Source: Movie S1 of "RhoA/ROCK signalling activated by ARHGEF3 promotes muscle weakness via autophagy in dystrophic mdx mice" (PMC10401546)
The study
The authors build 3D muscle rings in vitro from myogenic progenitor cells of wild-type and mdx mice (no dystrophin, a model of Duchenne muscular dystrophy), and study RhoA/ROCK signalling in muscle function.

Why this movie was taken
It belongs to the force test of untreated wild-type and mdx rings on days 5 and 7 after differentiation was induced. Each ring is held by the two pillars of a 3D-printed hydrogel cantilever and given 50-ms bipolar electric pulses at 1 Hz, 10 V/cm. A portable digital microscope camera films from above, in greyscale with no fluorescent marker. Pillar deflection is tracked to calculate force. The first and last frames each show one ring, differently shaped and without labels; the file may join several clips, but which genotype or day each shows is unsure. Rings were cast in a mould of 5/6.6 mm inner/outer diameter; no scale bar or clock is seen.

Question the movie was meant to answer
How do the rings and pillars behave under electrical pulses, and does this depend on genotype or day?

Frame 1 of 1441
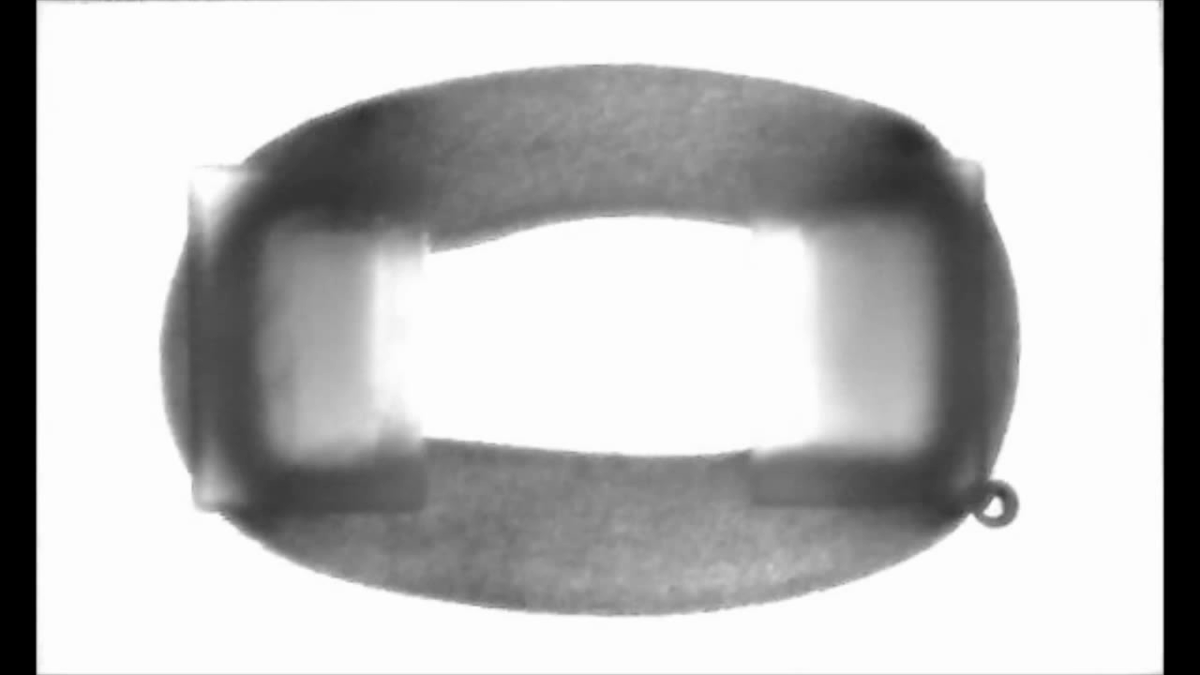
An engineered muscle ring is stretched around two hydrogel pillars, intact and holding its shape, with its two free arms ready to pull the pillars together. Myogenic progenitors have been induced to fuse into multinucleated myotubes within a matrix. The arms have continuous margins and faintly mottled tissue without resolvable myotubes, so alignment and sarcomeres cannot be judged; the dark areas around the pillars combine wrapped tissue with overlapping pillar material.

In skeletal muscle, an electric pulse depolarises the sarcolemma, Cav1.1 triggers calcium release through RyR1, and calcium binding to troponin lets myosin pull on actin. SERCA then clears the calcium and the fibre relaxes. At 1 Hz, separate twitches would be expected, each bending the pillars inward before their elasticity restores them. Dystrophin normally couples cortical actin to the laminin-rich matrix, so mdx rings may transmit force poorly or suffer membrane damage. RhoA/ROCK could also set resting tension through actomyosin.

The arms bow outward rather than running taut between the pillars, which probably means modest resting tension, although casting shape and tissue bulk could produce the same curve. One frame cannot separate rest from a twitch, and nothing here identifies genotype or day.

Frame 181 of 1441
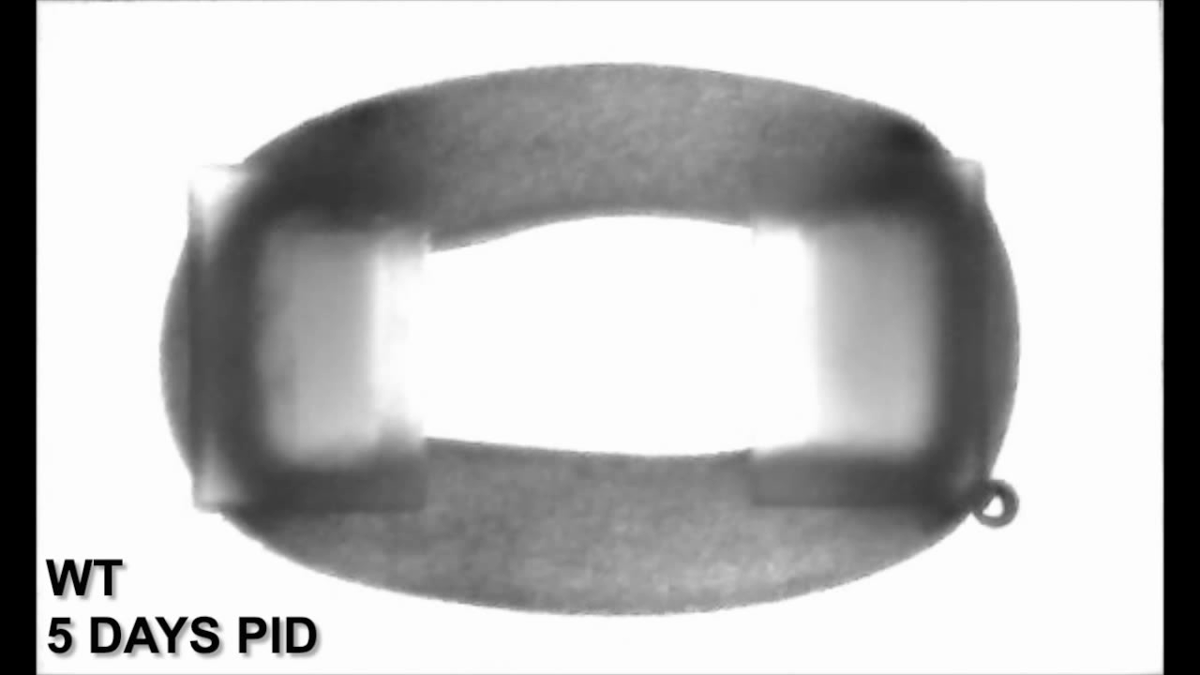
This ring is wild-type muscle five days after differentiation was induced, as the new label shows, and it is already contracting. Its myotubes should carry dystrophin, linking cortical actin to the matrix.

Four twitches have passed, reaching their peaks near frames 76, 106, 136 and 166. In each, both pillars are drawn toward the lumen by nearly equal amounts and the gap between them narrows by about 2.4%, within roughly six frames. Half of the shortening is lost about five frames later and the pillars are back near rest before the next pull. By the current frame the fourth twitch has almost fully relaxed. The stillness before about frame 65 tells nothing about the muscle, because the clip opens on a held picture.

The even spacing of 30 frames fits pacing at 1 Hz, if playback is about 30 frames per second, better than irregular spontaneous activity. Day-5 myotubes are therefore mature enough to couple depolarisation to calcium release and to load the pillars with working sarcomeres, although calcium itself is not imaged. Full recovery between pulses argues against rising tone, and the ring shows no tear or slippage at the pillars.

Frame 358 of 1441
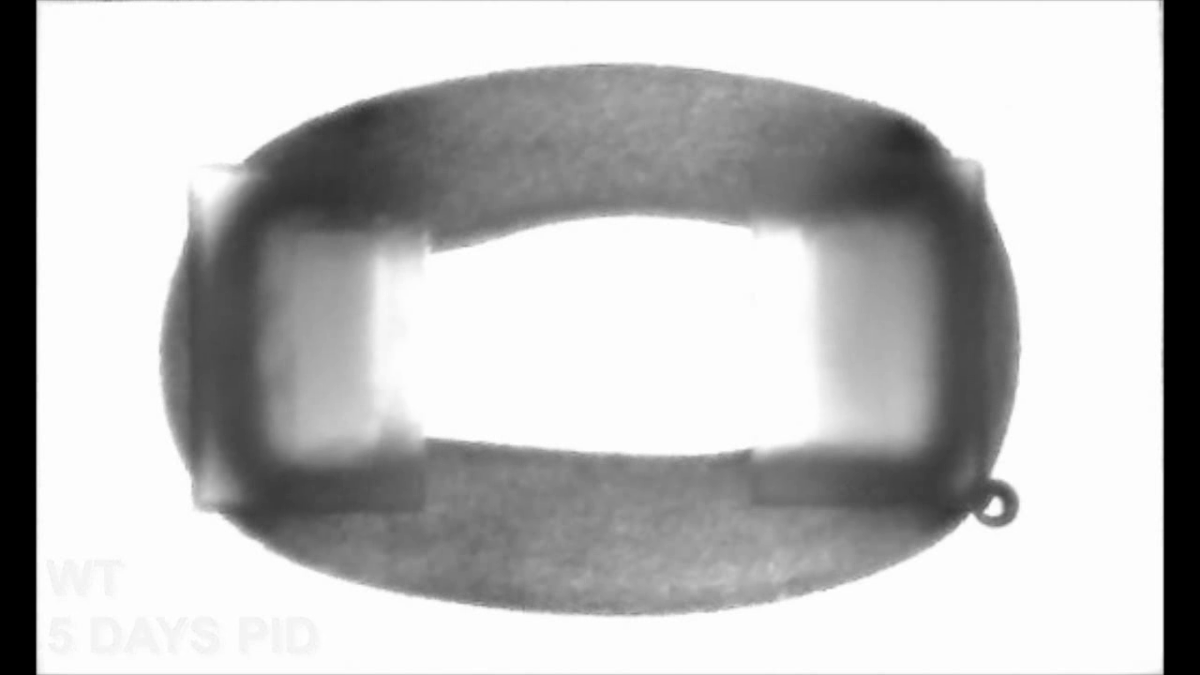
The wild-type day-5 ring keeps twitching at the same rhythm, with six more contractions peaking near frames 196, 226, 256, 286, 316 and 346. Each narrows the gap between the pillars by about 2.3–2.6%, and the ring is back close to its resting length by the current frame, where the label is fading and the clip is ending.

The size of the twitch barely changes over the ten contractions of the clip, so neither fatigue nor strengthening is visible. Each pulse probably releases a similar amount of calcium into a similar set of working sarcomeres, and the pillars' recoil re-extends the tissue before the next one.

Fast shortening, slower recovery and a 30-frame interval fit single, unfused twitches. There is no creep, incomplete relaxation that builds up, or tissue giving way at the pillars. This clip therefore gives a wild-type reference for both resting tension and twitch size at day 5, in one ring and in units of pillar movement, not force.

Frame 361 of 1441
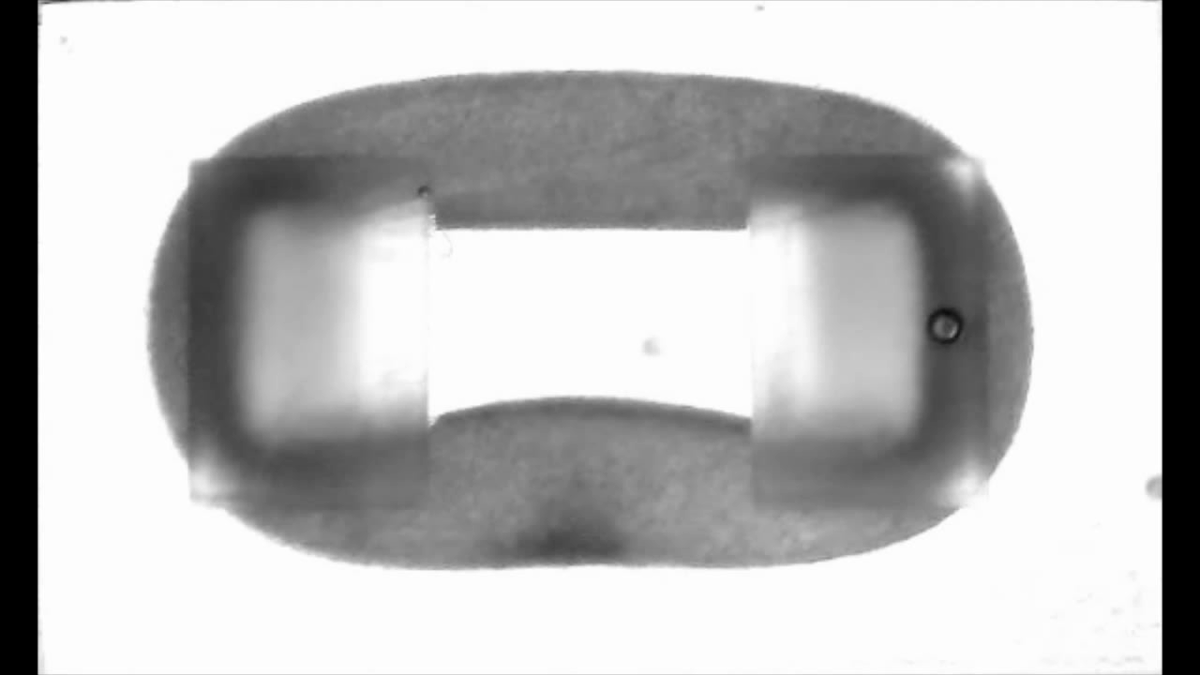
A different muscle ring now occupies the cantilever, so the change in shape is a cut between clips and not a contraction: the wild-type day-5 ring is replaced outright between neighbouring frames. No genotype or day is readable yet, so nothing here can be assigned to dystrophin loss or maturation.

This ring has settled into a different resting form. One arm has a nearly straight inner edge, while the other bulges into the lumen and is slightly indented outside, next to a dense patch. In engineered muscle, cells compact their matrix through actomyosin, partly under RhoA/ROCK control, so uneven compaction may have drawn tissue together there. A fold, a thicker cast region or cell debris would also darken transmitted light.

The flatter arms could mean higher resting tension, yet the pillars sit about as far apart as before, so at similar magnification there is no evidence of a stronger net pull. Twitching cannot be judged yet.

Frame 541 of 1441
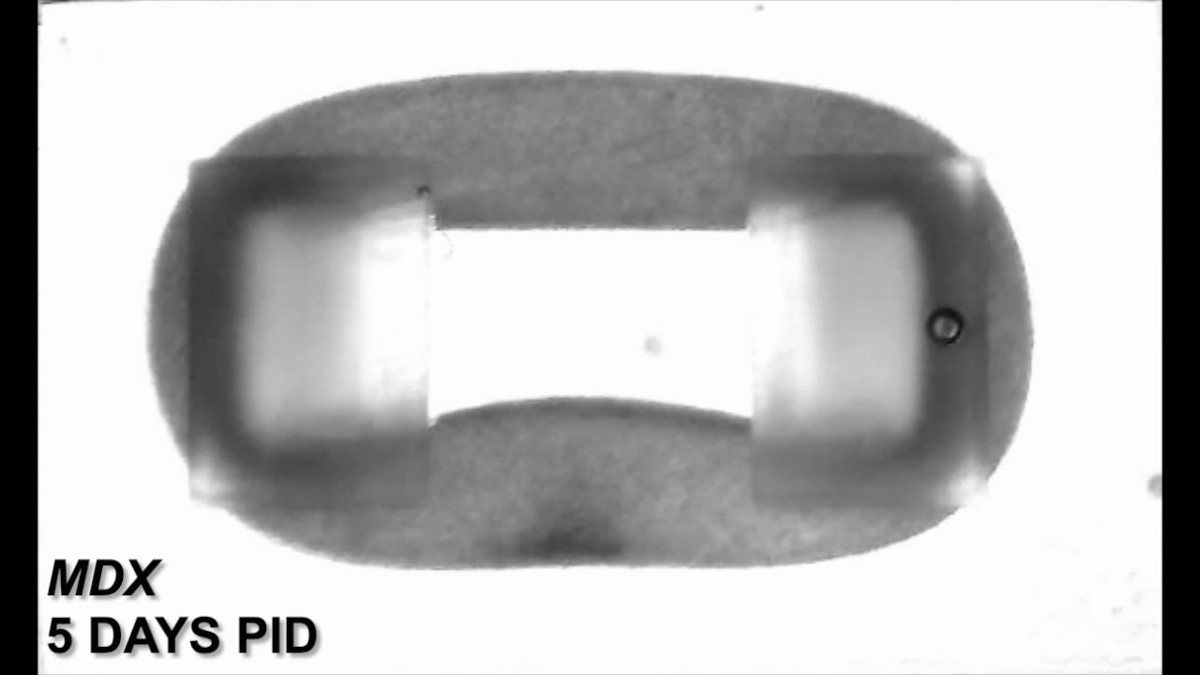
This ring is mdx muscle, five days after differentiation was induced, so its myotubes lack dystrophin, and it twitches weakly. After an opening held picture, four contractions peak near frames 436, 466, 496 and 526. Both pillars move inward each time, but the gap between them narrows by only about 0.9%, roughly a third of what the wild-type ring achieved at the same age. The rhythm, one twitch per 30 frames, is the same.

Excitation–contraction coupling therefore works without dystrophin, and the myotubes relax fully between pulses, with half the shortening lost within about five frames. The smaller pull could reflect fewer fused myotubes, sparser sarcomeres, weaker calcium release or poor lateral force transmission to the matrix. A different seating height on the pillars or a softer cantilever could also change the movement.

The tissue shows no tear, slippage or progressive shortening, so the missing link between cortical actin and laminin does not visibly compromise the ring as a whole. Membrane leaks in single myotubes would be invisible here. The indented arm with its dense patch may reflect casting or local compaction and should not be read as a dystrophic trait.

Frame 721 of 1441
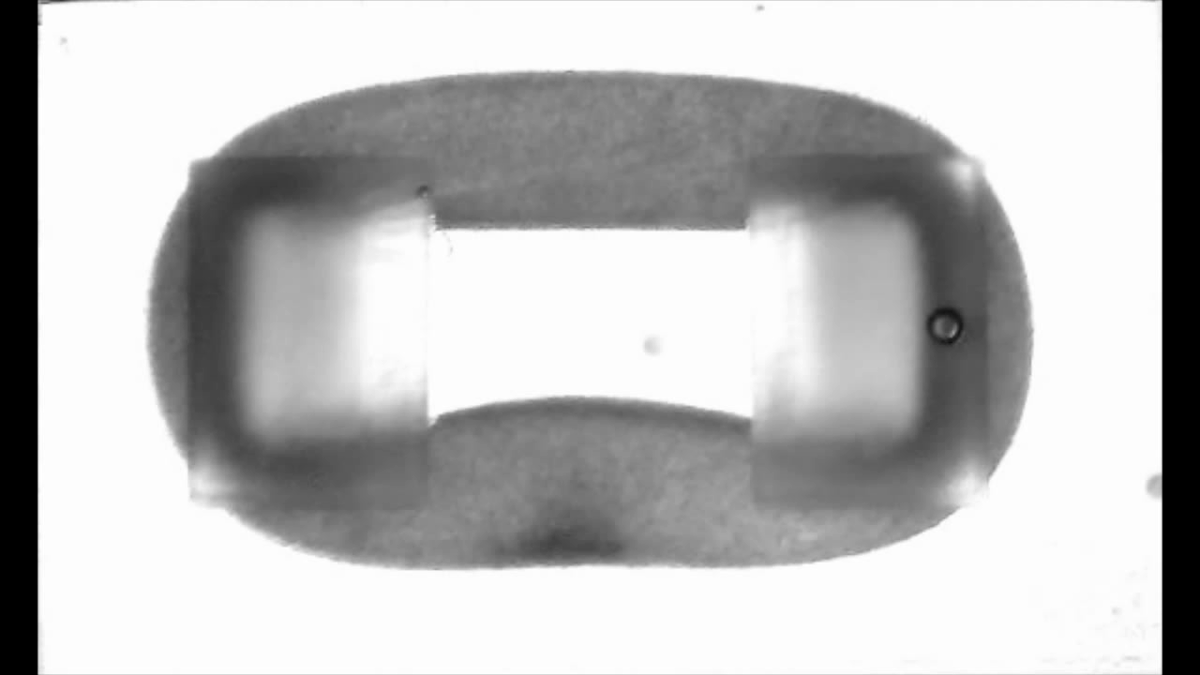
The mdx day-5 ring goes on twitching weakly and regularly, with six more contractions peaking near frames 556, 586, 616, 646, 676 and 706. Each narrows the gap between the pillars by about 0.7–0.9% and then reverses, so the ring is at its resting length in the current frame, where the label has faded.

The twitches do not shrink over the ten contractions of the clip. The weakness relative to the wild-type day-5 ring is therefore present from the first pulse and is not fatigue or damage building up under this gentle load. Recovery is about as quick as in wild-type at this frame rate, and no tone accumulates. That argues against gross calcium overload or contracture, which membrane leak can cause in dystrophin-deficient fibres, though smaller calcium defects would not show.

At day 5, then, both rings follow the same rhythm and the mdx ring moves its pillars less. One ring of each genotype cannot show whether dystrophin loss, slower maturation or ring-to-ring variation is responsible.

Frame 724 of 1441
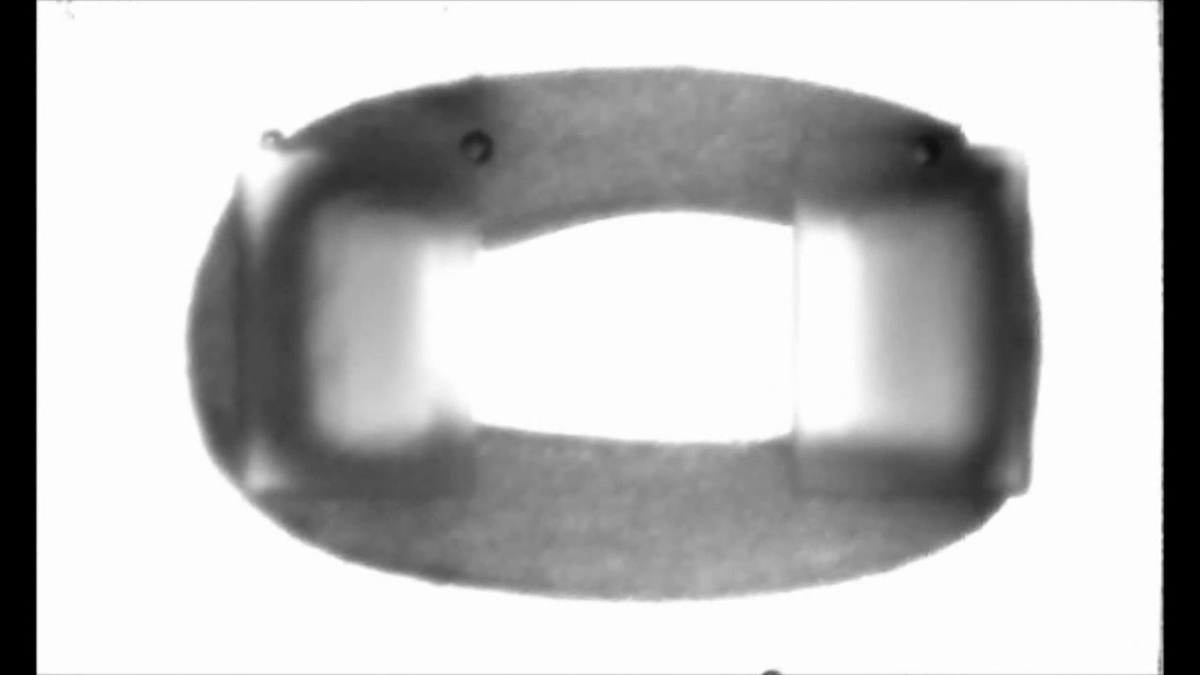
A third muscle ring has replaced the mdx day-5 ring at a cut between clips, so the changed shape is neither contraction nor relaxation. Genotype and day are not yet readable; day-7 tissue would fit the sequence, but that is a guess.

This ring lies close against the outer face of one pillar, whose corners project past the tissue, while it bulges beyond the other. Its arms look slightly slimmer than the previous ring's, and both bow outward around a rounded lumen. In engineered muscle, myotubes and remaining mononucleated cells pull matrix inward through actomyosin, partly under ROCK control, so further compaction could produce this snugger fit. Uneven casting or seating of the ring at a different height on the pillars could do the same.

The pillars stand about as far apart as in the mdx clip, so if magnification matches, there is no sign of markedly higher resting tension. These few frames cannot reveal whether this ring twitches.

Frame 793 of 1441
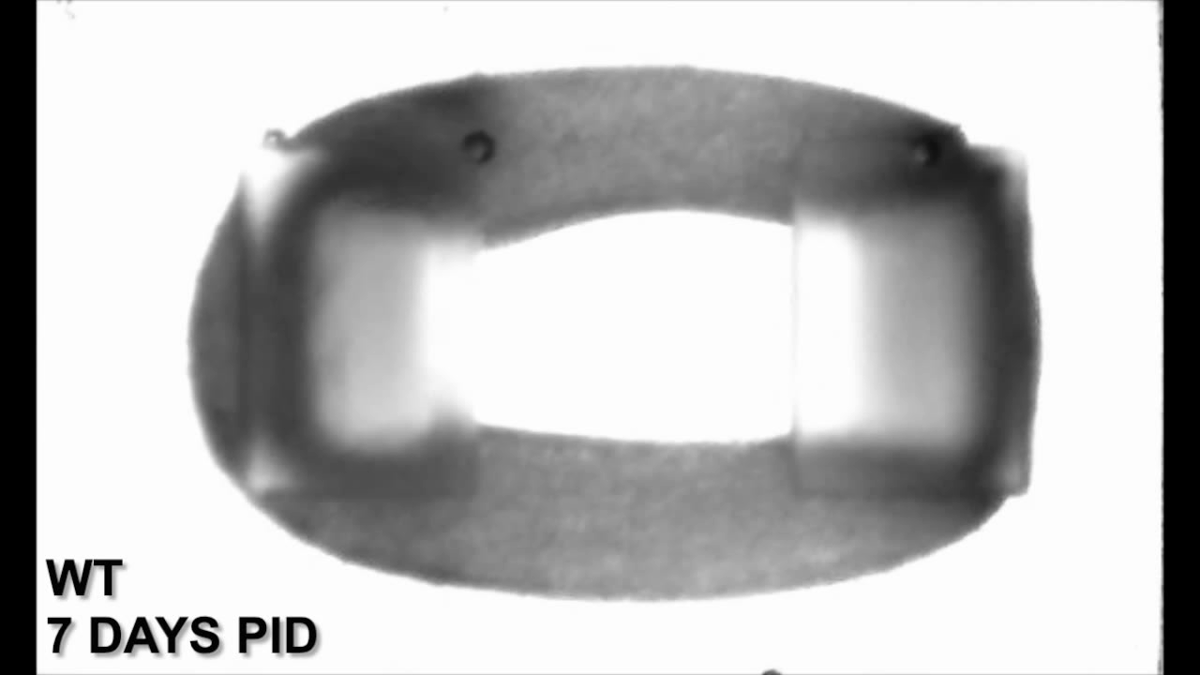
This ring is wild-type muscle seven days after differentiation was induced, as the label now confirms, and its first visible twitch is just starting. By the current frame both pillars and the tissue wrapped around them have begun to move toward the lumen, narrowing the gap between them by about 1.3% since three frames earlier. One pillar has so far moved about twice as far as the other.

Before this, the clip opens on a held picture until about frame 781, so the earlier stillness says nothing about the muscle. When motion begins, the ring rests at a slightly longer length for about ten frames and then shortens abruptly.

So sudden an onset fits myotubes responding to depolarisation with calcium release and cross-bridge cycling, and not slow ROCK-driven compaction. The uneven start may reflect unequal pillar stiffness or the way the ring is seated, but a small difference in when the camera records each side would look the same, so it is weak evidence for activation starting at one end. Without a pulse marker, a single onset cannot distinguish electrical pacing from spontaneous contraction.

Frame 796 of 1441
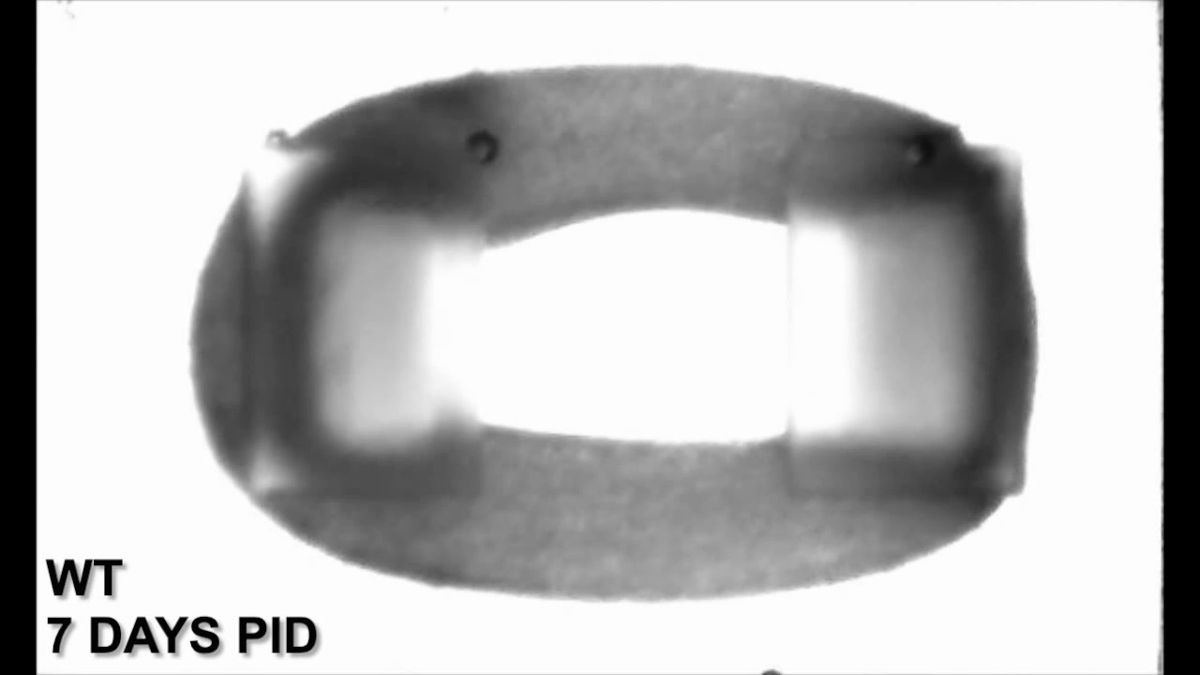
The wild-type day-7 ring is now at the peak of its twitch, with both pillars drawn toward the lumen. The gap between them narrows by a further 2% or so in three frames, making about 3.5% in all from rest. Dark specks on the tissue near each pillar also move closer together, and the wrapped ends travel with the pillars, so the muscle is shortening and loading them without obvious slippage. The pillar that lagged at the start has caught up: both have now moved by nearly equal amounts, as expected for tension carried along the two arms.

So abrupt and coordinated a pull is best explained by many myotubes releasing calcium together, with their cross-bridges shortening a connected tissue. Slow ROCK-driven compaction is unlikely at this speed. The whole pull is larger than the 2.4% of the wild-type ring at day 5, which fits further sarcomere assembly and maturation, although these may be different rings or differently seated ones. Near-synchrony favours electrical pacing. Relaxation has not yet been seen in this interval, so calcium clearance cannot be judged.

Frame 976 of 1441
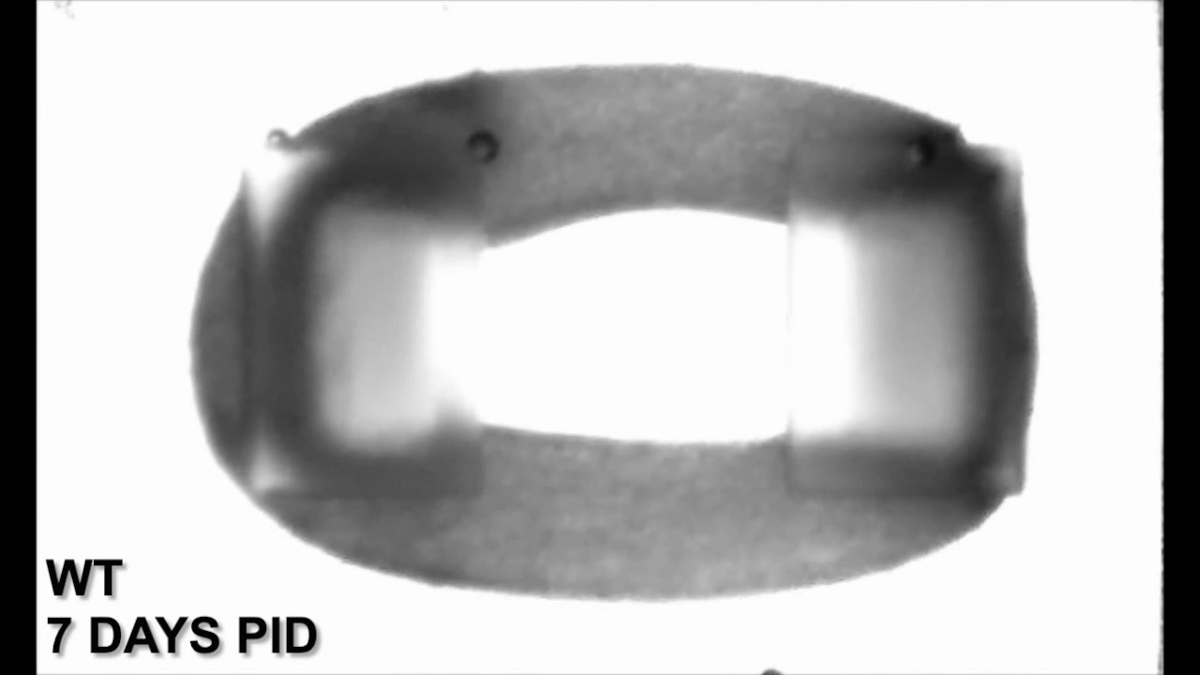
The wild-type day-7 ring relaxes and contracts again in a steady rhythm. After the first twitch it re-lengthens, losing half the shortening within about six frames and most of it within about twelve, and six more twitches follow, peaking near frames 826, 856, 886, 916, 946 and 976. The current frame falls on the peak of the last one, so the drawn-in pillars are a twitch and not a held contraction.

Each twitch narrows the gap between the pillars by about 3.2–3.5%, with both pillars contributing about equally. The even 30-frame interval matches 1 Hz pacing if playback is near 30 frames per second, and it is too regular for irregular spontaneous activity.

Full re-lengthening between pulses means that cross-bridges detach and the bent pillars recoil in time, so calcium is probably cleared, largely by SERCA, well within one period. Steady peaks show no fatigue or slippage. At about 1.4 times the movement of the wild-type day-5 ring, this pull is consistent with maturation, but pillar movement is not calibrated force and this is one ring.

